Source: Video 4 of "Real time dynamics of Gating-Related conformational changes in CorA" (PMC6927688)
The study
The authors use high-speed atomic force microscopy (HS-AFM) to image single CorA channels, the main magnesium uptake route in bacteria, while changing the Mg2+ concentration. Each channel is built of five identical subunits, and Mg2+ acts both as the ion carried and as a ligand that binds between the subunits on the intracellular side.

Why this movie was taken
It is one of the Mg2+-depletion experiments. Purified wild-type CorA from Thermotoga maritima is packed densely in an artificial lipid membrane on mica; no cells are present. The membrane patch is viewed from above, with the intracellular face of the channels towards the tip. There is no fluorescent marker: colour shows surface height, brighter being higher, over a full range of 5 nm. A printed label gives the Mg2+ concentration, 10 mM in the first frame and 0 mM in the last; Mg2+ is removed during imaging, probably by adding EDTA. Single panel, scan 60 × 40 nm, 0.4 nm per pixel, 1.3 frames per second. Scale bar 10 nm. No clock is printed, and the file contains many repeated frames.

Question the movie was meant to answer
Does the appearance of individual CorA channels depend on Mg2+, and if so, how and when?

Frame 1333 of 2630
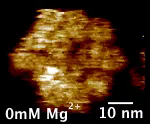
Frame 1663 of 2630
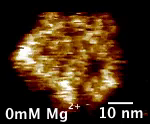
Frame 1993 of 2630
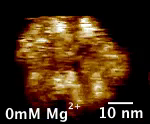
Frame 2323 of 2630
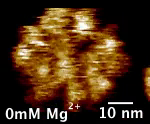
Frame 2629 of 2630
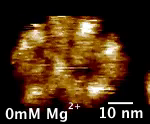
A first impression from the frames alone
A right-margin channel goes from low to persistently high long after the patch-wide step. Seen: in the sampled scans this site is low at 1878-1993, with a faint ring-like outline at 1878. It is high at 2028, weak at 2103 and 2178, then high in every sampled scan from 2253 to 2629. Its neighbours kept their own heights. Inference: one pentamer may have flickered into a distorted state and then been trapped there. That would mean channels still convert individually after the common step near 1540, which a single tip change cannot explain. Attached material remains possible.

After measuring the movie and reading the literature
One channel stands up late, but not permanently
After magnesium was removed, one of ten followed sites in the patch rose by about 1 nm while the others changed by less than half that, dropped briefly and rose again, which fits the reversible switching of single channels that the paper already describes.

CorA channels lose their flat five-fold ring when Mg2+ is withdrawn and stand taller. The first reader saw a right-margin channel join the tall ones late and suggested it had flickered and then been trapped.

The trapping part fails. The site falls by about 0.7 nm raw or 0.9 nm corrected at 2511-2590, then rises again. It was intermediate, not high, at 2181-2311. The low at 2103-2178 belongs to a patch-wide change, with opposite sides moving in opposite directions and the fitted slope altered. The brief high at 2028 coincides with changes elsewhere. With two or three high spells, dwell lengthening cannot be tested.

What holds is a late rise in 1 of 10 followed sites. Near frame 2311 it climbs 1.19 +/- 0.16 nm raw, 0.97 +/- 0.18 nm after removing a surface fitted without it. Two sites lower in the patch drift up by about 0.4 nm corrected; the two nearest tracked sites do not change after correction. The step survives four colour inversions, a registration check without the target and a wider search. With the same windows, 0 of 87 grid sites in earlier stretches, mostly edge sites, step by 0.9 nm or more. Shorter windows did give 1.09 nm once at 10 mM, and the windows at 2311 were chosen after seeing the trace.

The general statement that channels convert one by one is not shown by this movie. Of 18 corrected events after frame 1850, only three were isolated, all at the target; 15 coincided with changes at other sites, through shared tilt, repacking or true coupling. A tip change cannot explain the target's own step, because the other sites, including the one farther right, do not make it.

Conformational switching of one channel is the likeliest cause, but no ring is resolved there, the spot slides 2-3 nm during parts of the high spell, and repacking or a particle remain possible.

Repeats were not quantified. Video 5 shows tall molecules coming and going by eye, sometimes in groups; video 7, at 10 mM, shows rings without such changes in the sampled frames but is short.

The paper already reports the behaviour: Fig 3a is a single-channel trace with reversible steps and long late dwells, and Fig 3c plots event numbers and dwell times. Fig 3b shows this patch with the spot not bright at 11 min and bright at 14 min. Earlier work saw MloK1 channels blink in height. Only the trace of this one site is left over.

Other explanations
1. Lateral shift, tilt or repacking of the channel in a loosening patch, without internal conformational change. For: 2-3 nm shifts at times; a gap opens beside it near 1890. Against: position nearly constant across the step (y 43-45, x 104-109) and a wider search radius gives the same step. About 15%.

2. Attached loose particle. For: compact spot, no resolved ring. Against: goes up, partly down and up again at one place, within the heights of other tall spots (top reaches 4.6 nm). No direct test was possible. 6%.

3. Patch tilt, bow or flattening. For: the low at 2103-2178 and most earlier events are shared between sites. Against for the 2311 step: survives a surface fit excluding the site. 2% for that step.

4. Tip, force or trailing-edge change. Against: should alter all, or all right-edge, sites; the neighbour farther right does not change at 2311. 2%.

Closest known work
PMC6927688 (opened, the source) is nearest: same phenomenon, same patch in Fig 3b; left over is only the unplotted trace of this one site.
PMC5034309, MloK1 HS-AFM (opened at passages): channels blink between heights, with more blinking and greater heights on ligand depletion; different protein and ligand, much shorter dwells.
PMC6162275, SthK HS-AFM (opened at passages): ligand-driven height change spreading with time in a crystal.
PMC8865849, CorA SANS/MD/NMR (opened at passages): disputes a large average Mg2+-dependent rearrangement; no single-channel traces.
PMC4579555, CorA cryo-EM at low Mg2+ (not opened, abstract only): asymmetric pentamer, static.

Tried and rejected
My first claim that other sites also convert individually was dropped: the event search showed that Lup near 2136 and the middle site near 1911 and 1966-1976 change together with other sites. A first grid search missed the known target and was discarded; the denser one recovered it (+0.96 nm), with 0 of 85 site-windows above 0.7 nm in frames 501-1171 but 3 of 33 in frames 1-221. On video 5 it gave steps up to 4 nm at moving edges, and on video 7 it gave steps too, up to 2.4 nm, probably debris, so neither count is used. A fixed-circle height mixed lateral motion with height; local peaks were used instead.

